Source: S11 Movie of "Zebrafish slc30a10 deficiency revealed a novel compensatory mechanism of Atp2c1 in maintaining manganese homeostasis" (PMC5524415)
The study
The authors use CRISPR/Cas9 to make zebrafish lacking working slc30a10, a gene whose human counterpart encodes a manganese (Mn) exporter and is mutated in an inherited Mn disorder. They study Mn handling, behaviour and organs in these fish, and test treatments used in patients.

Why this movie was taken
It belongs to a test of chelation with EDTA-CaNa2, a metal-binding drug given for Mn overload. slc30a10 mutant embryos (10-bp deletion line) were kept for 24 h in Mn plus EDTA-CaNa2 and filmed at 6 days post-fertilization. The methods give 250–300 µM MnCl2 and 2 mg/ml EDTA-CaNa2; the exact Mn dose here is not stated. It is a single view of one dish under a stereo microscope, with no fluorescent marker. The thin rod entering the dish is probably the soft tip used to touch tails in the escape test. No clock or scale bar is visible in the frames supplied; many frames are repeats.

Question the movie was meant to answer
How do mutant embryos given both Mn and the chelator hold themselves, swim, and respond to touch?

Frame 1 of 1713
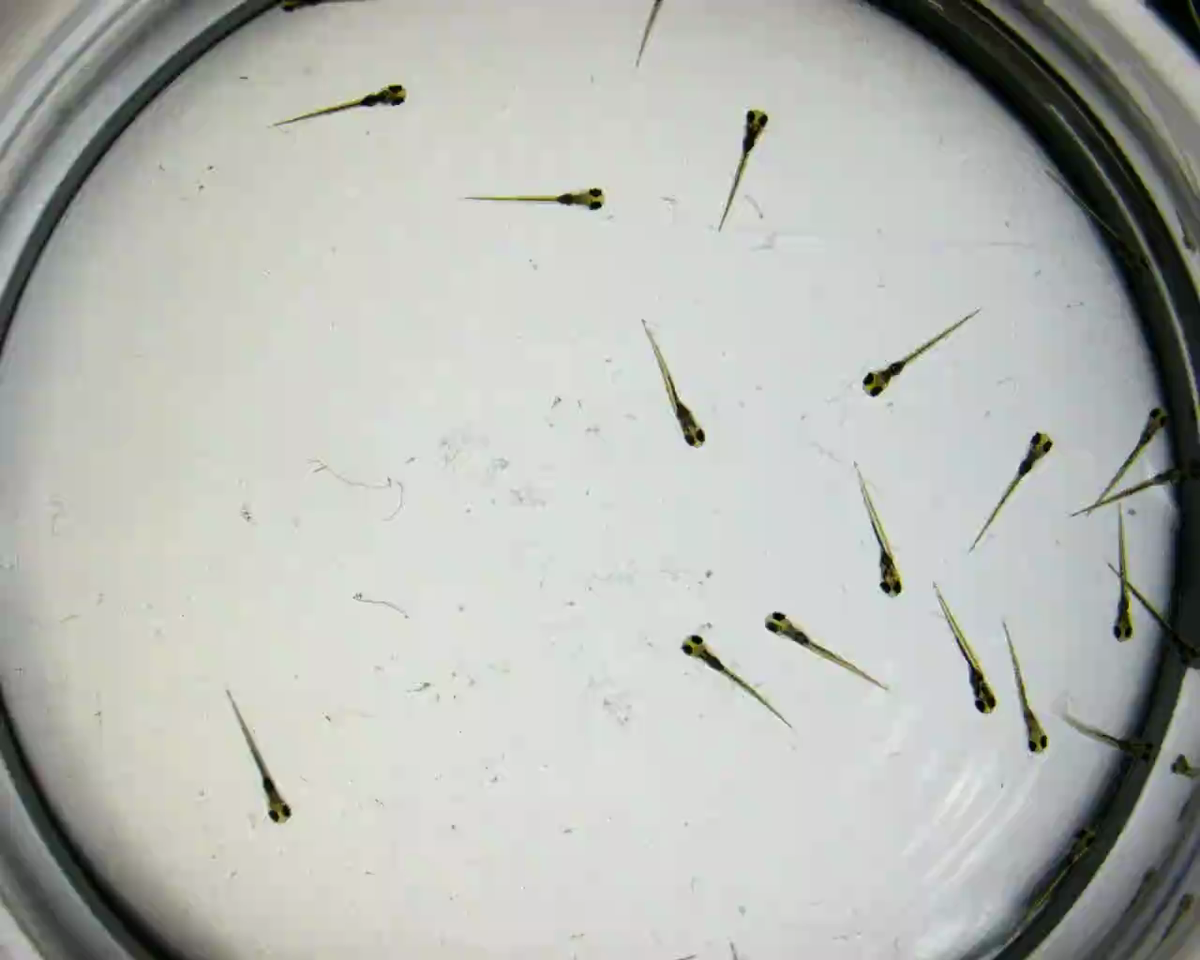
These 6-day-old zebrafish larvae lack working slc30a10, so the dish tests whether a chelator can keep their balance and motor circuits working under a manganese load. In other work, SLC30A10 pumps Mn out of cells, including liver and gut cells that excrete it; without it, Mn builds up in tissues, including the brain. EDTA-CaNa2 can exchange its calcium for Mn. Because both were in the bath, it could promote Mn excretion, or simply bind Mn in the water and limit uptake.

Normally, otolith organs of the inner ear drive vestibular reflexes that keep a larva back-up, helped by the gas-filled swim bladder. Touch on the tail excites sensory neurons, which recruit Mauthner and related hindbrain neurons; these activate spinal motor neurons and trunk muscle on one side, producing a fast C-bend and then swimming.

Here, most of the roughly twenty larvae in view hold straight trunks and show both pigmented eyes from above, the view expected of back-up fish rather than fish lying on their sides. Their balance system therefore appears largely functional, although larvae at the wall are hard to judge. They face many directions, with more toward one side of the dish. One frame cannot show whether they swim or respond to touch, and without untreated mutants it cannot attribute this posture to EDTA.

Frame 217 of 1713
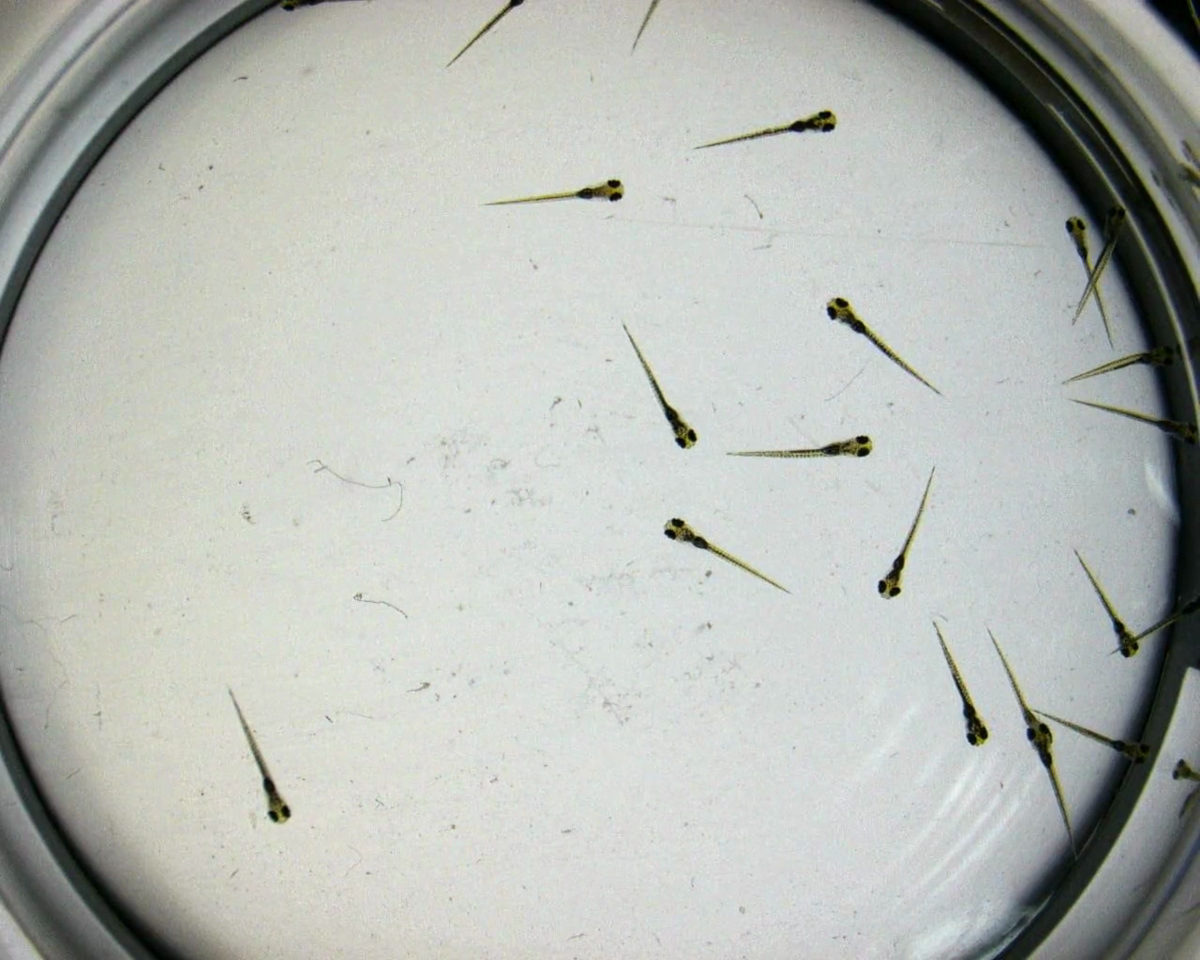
The larvae are swimming spontaneously in the separate bouts typical of this age: no rod is in view, yet several change place or heading between long rests. One darts to the wall, another pivots with its head nearly in place, its tail curved, then straightens.

The most telling bout tests balance. A larva in mid-dish turns well over 100 degrees, crosses about one and a half body lengths and lands tilted, with one flank and the gut in view and its eyes shifted to one side. It stays tilted while other larvae make whole bouts, makes slight tail bends with its head almost in place, and is nearly back-up again by the end. In other larval zebrafish, the vestibular nucleus answers a roll with a slight body bend near the swim bladder that sets gravity against buoyancy and rights the fish (PMC10006170). The slow recovery here fits that reflex, though the circuit is not seen. Larvae that stop elsewhere in open water settle back-up at once, so the tilt is an exception, and it is corrected.

In other work, brainstem neurons start such bouts and spinal circuits alternate left and right motor neurons. These mutants evidently retain enough of that pathway to start, steer and stop. Others, such as the isolated larva, barely move; resting is normal. Touch responses remain untested.

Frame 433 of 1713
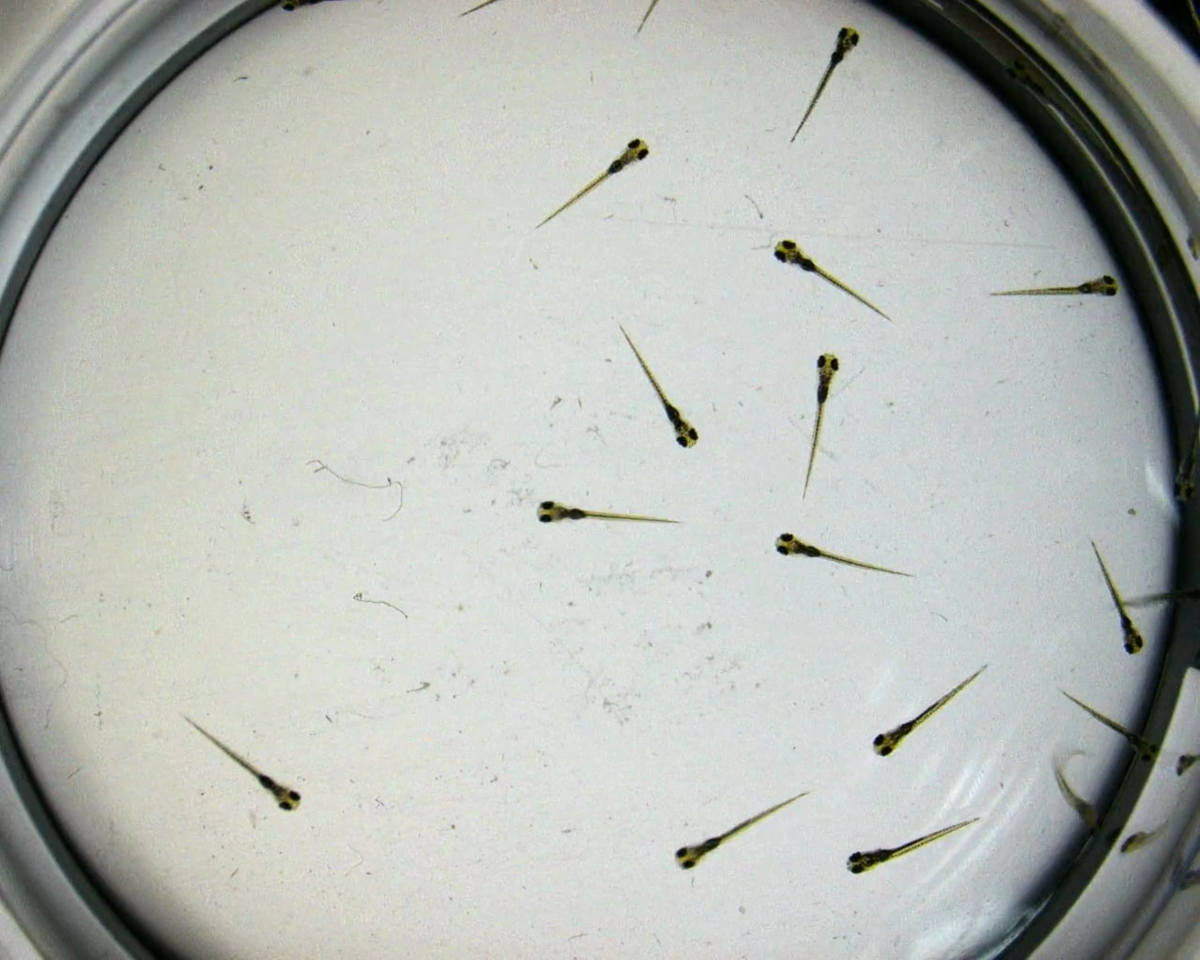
The larvae keep swimming in unsynchronised bouts, and turning now stands out. One larva in the open dish swings roughly a quarter turn and then holds its new heading, while others near the wall throw their tails into a strong bend before reappearing straight elsewhere. Tail blur is brief against the rests, so axial muscle contracts quickly and then stops; in other larval zebrafish, turns reflect extra drive to motor neurons on one side.

The crowded larvae near the wall separate soon after two of them bend at about the same time. Contact or water movement from a neighbour could have excited touch neurons or lateral-line hair cells, but coincidence is equally possible, and no rod is in view, so this is not the touch test.

The isolated larva, called nearly still earlier, also pivots slightly, so it can move. Most larvae in open water show both eyes after turning, which adds support for functional balance, though not for EDTA as its cause.

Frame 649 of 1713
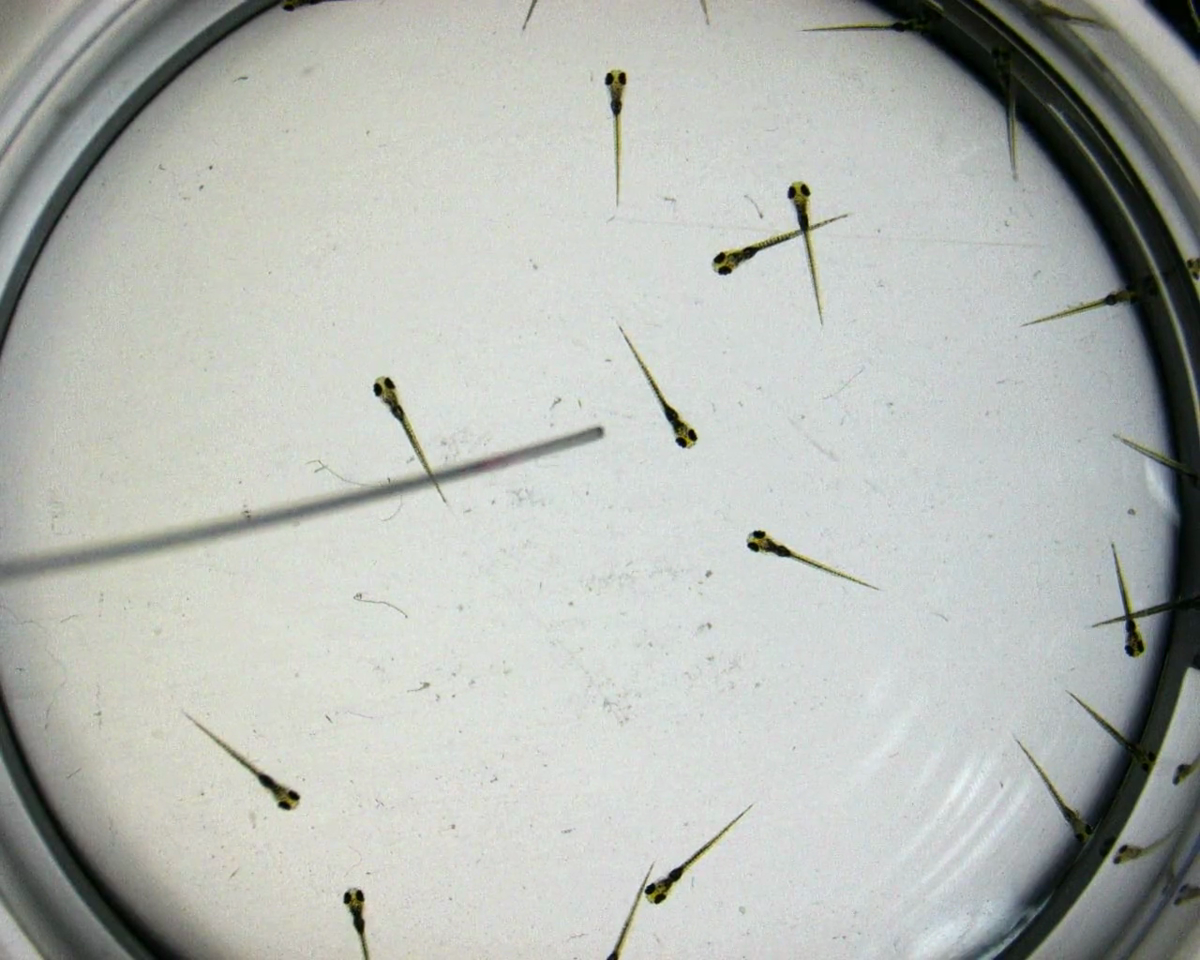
The larvae now have a new stimulus: the rod enters late in this interval, coming into sharper focus as it is probably lowered toward them. The larva that had been advancing in short, straight bouts gives the first candidate response to it. It stays straight until the still-blurred tip comes alongside its trunk; by the next view its head has swung roughly 55 degrees, away from the rod, with its tail bent, and it then glides a little further. The tip meets its outline only from above, and the rod may still be higher, so light touch, water displacement sensed by lateral-line hair cells, or the rod's shadow could each have started this. A spontaneous turn is possible but less likely given the timing.

In the same view a second larva, well away from the tip and overlapped by a neighbour, turns by a similar amount. The two had lain overlapped for some time, so fresh contact is not obvious; a shared disturbance or coincidence could explain it.

The resting larva beside the tip neither bends nor moves, but a visible gap remains, so this is not a failed touch response. Before the rod appears, one swimmer advances in repeated bouts until it overlaps a neighbour, which then pivots; touch is plausible, though they may be at different depths. Swimmers in open water settle back-up after these turns.

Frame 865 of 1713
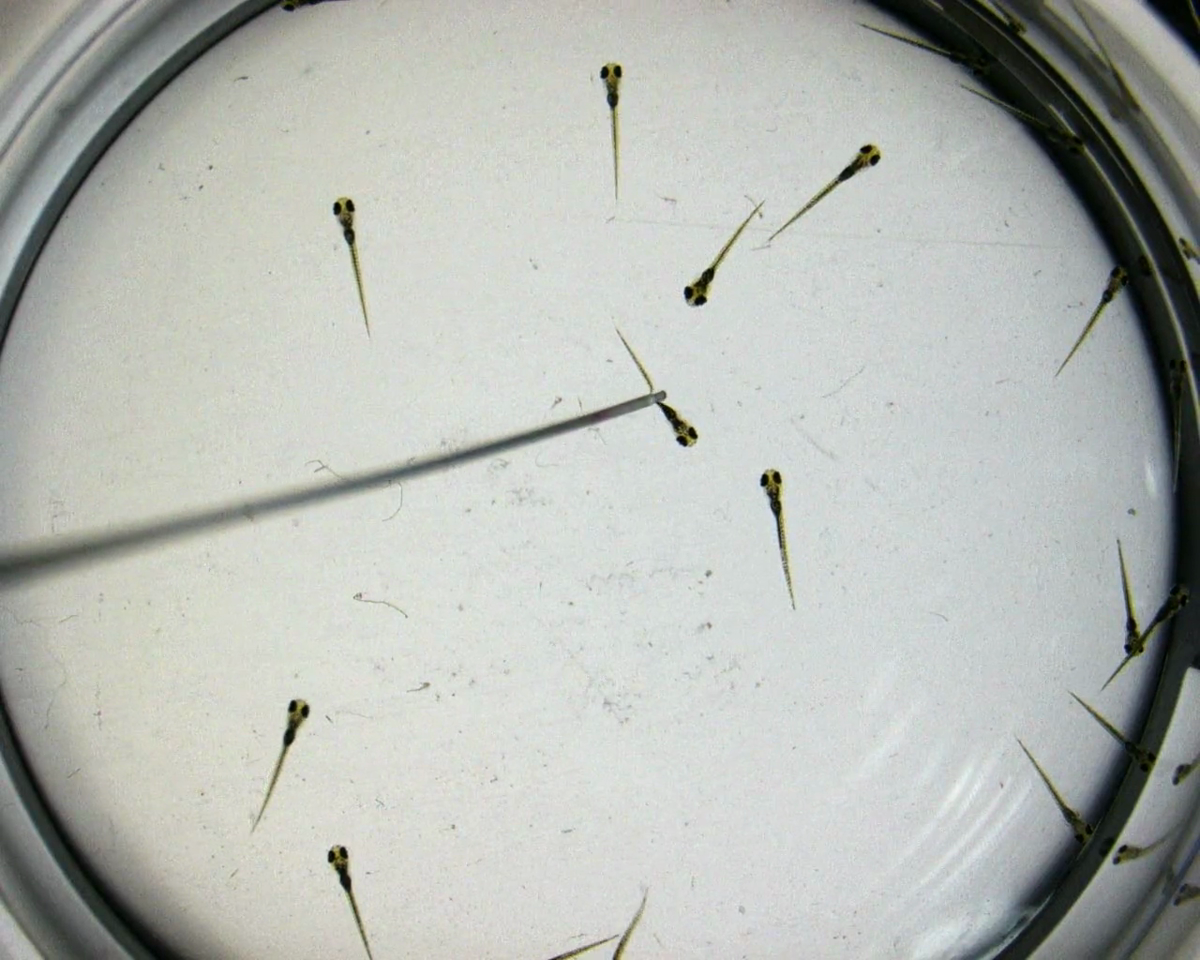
The resting larva in mid-dish now faces the closest thing yet to a touch test, but shows no escape. The rod tip nears its tail, withdraws slightly, then comes to overlap its trunk, while the larva stays straight and in place. If the tip is pressing on the skin, touch neurons have not driven the escape network past threshold; if it is still just above or below the fish, no touch has occurred. Overlap from above cannot separate these, so this is not yet evidence of a sensory or motor deficit.

Soon after the tip comes over that trunk, the next larva beyond it, about a body length away, bends its tail and turns roughly 55 degrees. Nothing touches it, so water movement, sight or a spontaneous bout could be the cause.

The larva whose tail lay under the shaft beats its tail and moves forward clear of it, possibly provoked, then continues in short bouts. Far from the tip, the isolated larva turns over 100 degrees in several steps, all in one direction. In other zebrafish larvae, hindbrain circuits bias successive turns to one side, so this fits ordinary exploration. The crossed pair also separates by turning and swimming. Both eyes remain visible from above in these swimmers, so balance still holds.

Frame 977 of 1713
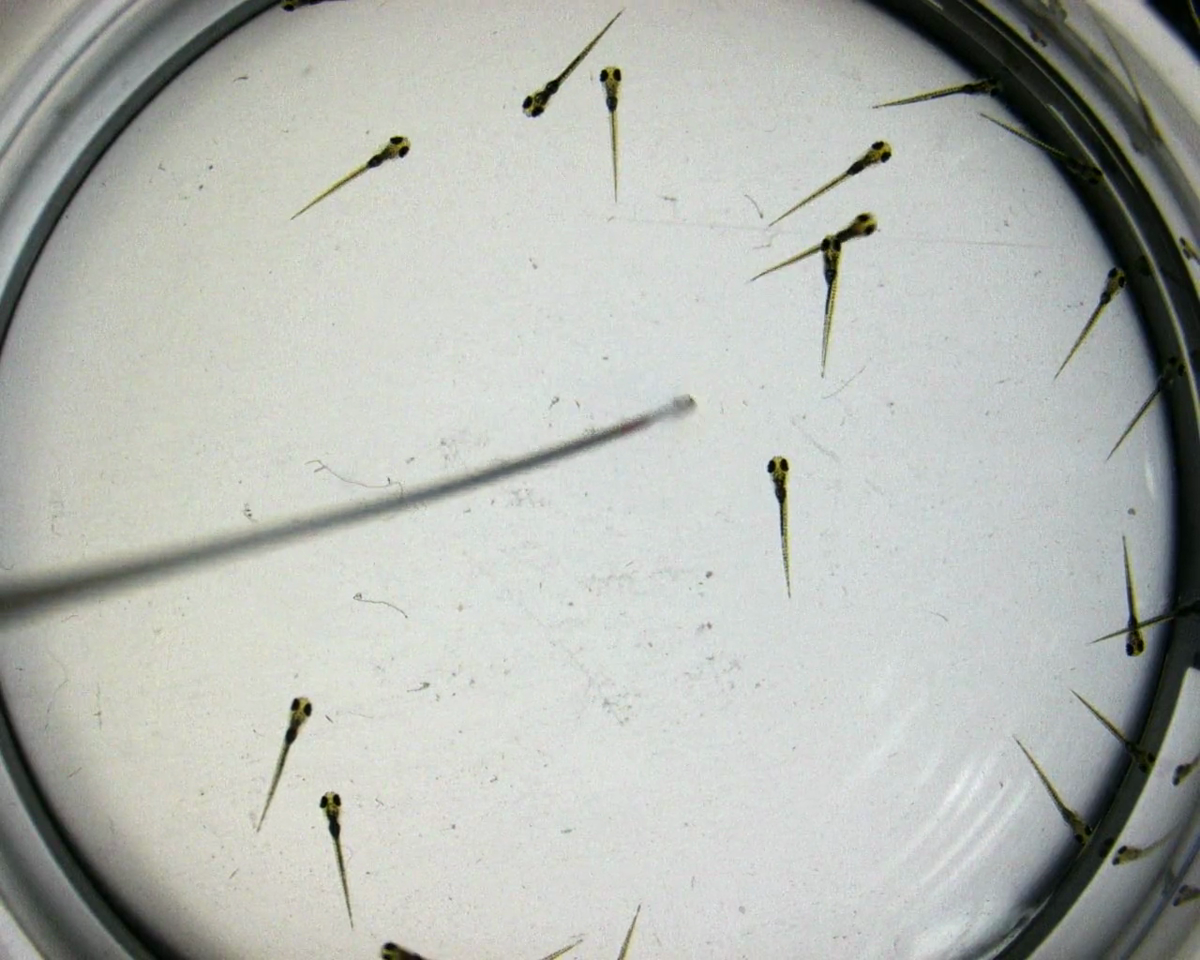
The larva under the rod tip now makes the clearest touch-evoked escape so far: after staying still while the tip overlaps its trunk, it throws its body into a fast, strongly curved bend and leaves. It, or almost certainly the same larva, reappears straight about two body lengths away and slightly tilted; by the next view it has turned upward past its neighbour and lies back-up. Trunk touch neurons probably drove Mauthner or related hindbrain neurons past threshold, then spinal motor neurons and axial muscle. The earlier stillness probably means that the tip had not yet pressed firmly, although contact itself is not resolved.

The neighbouring larva, facing the tip, briefly loses its balance. As the escaper passes within about a body length, it shifts sideways and rolls onto its side, showing one flank, gut and swim bladder, and rests so for three successive views. It then bends strongly, reverses by more than 100 degrees and ends back-up. The escaper's wake, the withdrawing tip or the larva's own movement could have rolled it; the recovery suggests that ear and motor circuits can still right the body during a swim.

The larva just beyond the escape path barely moves, so the disturbance did not startle the whole dish. Whether EDTA preserved this righting needs Mn-only and untreated mutants.

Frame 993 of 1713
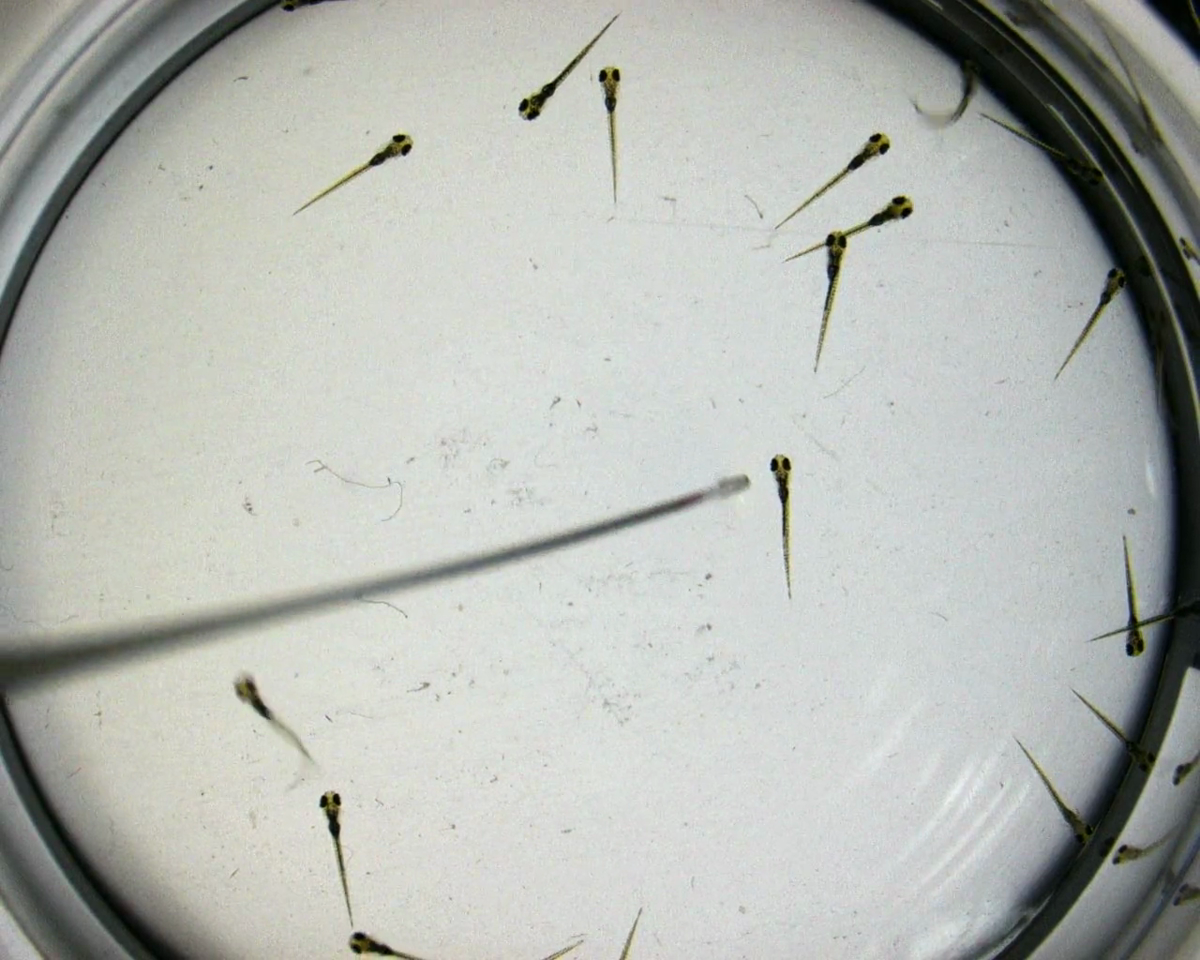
The larva nearest the shaft turns as the rod sweeps toward it. Its head fans to one side while its tail bends, its trunk near the swim bladder stays nearly in place, and it then swims off about 60 degrees from its old heading. That pattern fits one-sided spinal motor drive followed by propulsive tail beats. A gap separates it from the shaft, so touch is unlikely. The approaching shadow or water movement may have excited retinal or lateral-line circuits, but its new course does not lead clearly away from the rod, so a spontaneous turn remains possible.

The mid-dish larva stays straight as the tip closes on its head and trunk. A visible gap remains, so its touch response is untested.

Far from the tip, one wall larva throws its tail into a strong curve and another darts from its place, probably spontaneously. One of the crossed pair slides forward past its neighbour without an obvious bend, through gentle swimming or water drift, and stays back-up.

